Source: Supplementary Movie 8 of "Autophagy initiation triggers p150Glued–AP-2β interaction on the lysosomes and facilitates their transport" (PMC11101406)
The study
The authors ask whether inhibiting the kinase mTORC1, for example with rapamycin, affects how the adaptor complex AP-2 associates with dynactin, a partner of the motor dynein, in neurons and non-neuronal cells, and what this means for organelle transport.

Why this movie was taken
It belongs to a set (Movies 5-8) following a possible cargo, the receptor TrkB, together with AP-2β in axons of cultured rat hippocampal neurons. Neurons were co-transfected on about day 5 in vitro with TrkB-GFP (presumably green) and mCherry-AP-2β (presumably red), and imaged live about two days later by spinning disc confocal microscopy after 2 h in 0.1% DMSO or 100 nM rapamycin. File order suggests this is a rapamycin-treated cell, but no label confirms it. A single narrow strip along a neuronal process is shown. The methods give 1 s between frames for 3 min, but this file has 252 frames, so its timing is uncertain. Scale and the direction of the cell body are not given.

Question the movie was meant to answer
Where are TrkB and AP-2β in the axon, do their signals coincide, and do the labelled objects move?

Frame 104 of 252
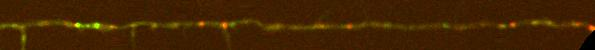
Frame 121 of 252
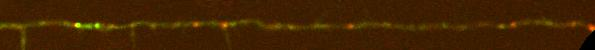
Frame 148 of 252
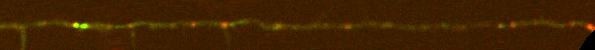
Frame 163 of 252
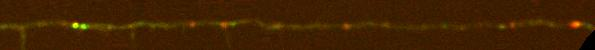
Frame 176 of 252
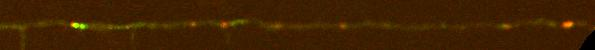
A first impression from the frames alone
A TrkB organelle that had been still for over 100 frames starts moving somaward just after an AP-2β carrier reaches it. Frames: the smaller TrkB organelle hardly moves until an AP-2β carrier lies against its distal side near frame 125 and is no longer separate by about 131. The organelle then closes on the larger TrkB body by 148. Established: in other neurons AP-2 binds dynactin p150 and travels on retrograde TrkB-containing autophagosomes. Inference: a docked, stationary TrkB organelle might be activated by receiving adaptor-bearing membrane that brings or engages dynein, instead of recruiting AP-2 where it formed. A passing carrier, release of a tether, or pulling by the third TrkB body in front of it could give the same order of events. One case only.

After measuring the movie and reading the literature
Stalled TrkB organelle moves after AP-2 carrier arrives
In one rat axon, a receptor-carrying organelle that had sat almost still for about 130 frames moved a short way towards the cell body about ten frames after a vesicle marked with the adaptor AP-2 drew up beside it, but this followed only one of five such meetings found in two axons, so no cause can be claimed.

The claim that AP-2 arrival sets the TrkB organelle moving cannot be tested properly here: dynein and dynactin are not labelled, and there are only two independent axons. The one other axon came out against it. What stands is the sequence, seen once.

A TrkB organelle beside a brighter one hardly stirs for about 130 frames: it creeps about two pixels in the first hundred, and no 12-frame stretch before frame 130 exceeds 1.5 pixels. An AP-2β carrier leaves a branch base near frame 55, pauses, and from about frame 125 lies 6-7 pixels on its distal side. At frame 135.5 (134.5-136.5) the organelle leaves towards the soma at about 0.9 pixel per frame and joins its neighbour by about frame 150. Movie 7, the full field of the same recording, shows the same. Drift, repeated frames and saturation do not account for it.

Some AP-2 probably leaves with the organelle. Its red-to-green ratio reaches 0.81 at departure and red trails green by 0.8-0.9 pixel. The ratio was 0.51 just before contact but 0.62 earlier, so the rise is modest, and overlap with a red swelling blurs it. The control objects for the offset were imperfectly tracked. Fusion is not resolved.

Measurements against a causal reading are several. Somaward departure followed one of five meetings that I identified by eye. The same carrier had earlier passed a dim TrkB-positive object at x 133 without moving it. At x about 503 an AP-2 object came and went. In MOESM6 one TrkB body stayed put, and another swapped sides with its carrier and went distally. An automatic census missed the target event and was discarded. A third TrkB body in the cluster was already shifting before contact, though the date of its onset is uncertain, and the run was only about 15 pixels.

Fig. S1H plots this kymograph, with the soma direction, and also the opposite outcome in the DMSO axon; main Fig. 1 concerns p150. The text passages read do not discuss contact or timing. Nearest opened work: AP-2-dependent retrograde TrkB transport (PMC5385568) and dynein gained by fusion with late endosomes (PMC5235353). What is left is a single, uncommented instance, most simply a local rearrangement (about 60%); activation by delivered AP-2 is inference, about 6%.

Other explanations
1. Activation by AP-2 or motor-bearing membrane (about 6%). For: timing, trailing red. Against: 1 of 5 meetings, opposite direction in MOESM6, short run.
2. Joined pair, the carrier's own motor moving both (about 25%). For: red on the distal side, carrier already moving somaward. Against: carrier slowed and spread for about 10 frames; R in the swelling behind went 40 to 53 to 34, so part may stay or disperse; R/G rise is modest against frames 96-106.
3. Tow by the third TrkB body (about 8%). For: it moved first; green bridged the gap at frames 106-121. Against: by frames 125-137 the gap is dark in green and the third body has nearly stopped.
4. Coincidence, spontaneous release or local change in track or swelling (about 60%). For: several neighbours rearrange in frames 106-150. Not excluded.
5. Drift or display artefact. Shift at most 0.35 px against 10-15 px of movement. Rejected.
6. Green bleed-through explains the red on the body. The changing ratio and offset argue against it as the whole story, but overlap with the red swelling could produce part of both.

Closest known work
- PMC5385568 (opened by passages), nearest on molecules: AP-2 co-travels with LC3 autophagosomes and TrkB travels with LC3 in axons; loss of AP-2 lowers retrograde LC3 and TrkB speed and raises the stationary LC3 fraction. Differs: passages read describe no still TrkB organelle leaving after an AP-2 carrier arrives.
- PMC5235353 (opened by passages), nearest on mechanism: states, citing Cheng et al. 2015, that autophagosomes gain retrograde movement by fusing with late endosomes that bring dynein-Snapin. Differs: Snapin, not AP-2. Cheng et al. was not opened and search did not return it.
- PMC6884526 (opened by passages): TrkB amphisomes move retrogradely and stop at boutons under SIPA1L2/Snapin control. Differs: no contact trigger in the passages read.
- PMC11101406: source paper, plots the kymograph without comment.
Left as new: only a single uncommented instance of AP-2 contact followed by TrkB departure.

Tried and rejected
- Automatic census of contacts: missed the target event, so it failed its positive control; its single hit (MOESM6, frame 161, TrkB shifting +14 px distally) agrees with the hand reading but its zeros are not counted.
- Automatic tracks of the MOESM6 carrier and the x 503/515 pair jumped to neighbours; replaced by channel-specific peaks. The x 503 pair is not separable while overlapping.
- Third-body onset (frame 113) lies at the edge of the fit's search range, so the date is not reliable; fitted positions 54.1 at frame 108 and 48.3 at frame 118 still put its shift before contact.
- Unmixing and three-Gaussian fits are degenerate when bodies are close; values after frame 147 not used.
- Red budget: both channels fall by about 10-15% by frames 150-158, so transfer cannot be shown.
- The five meetings were chosen by eye from kymographs, not blind.

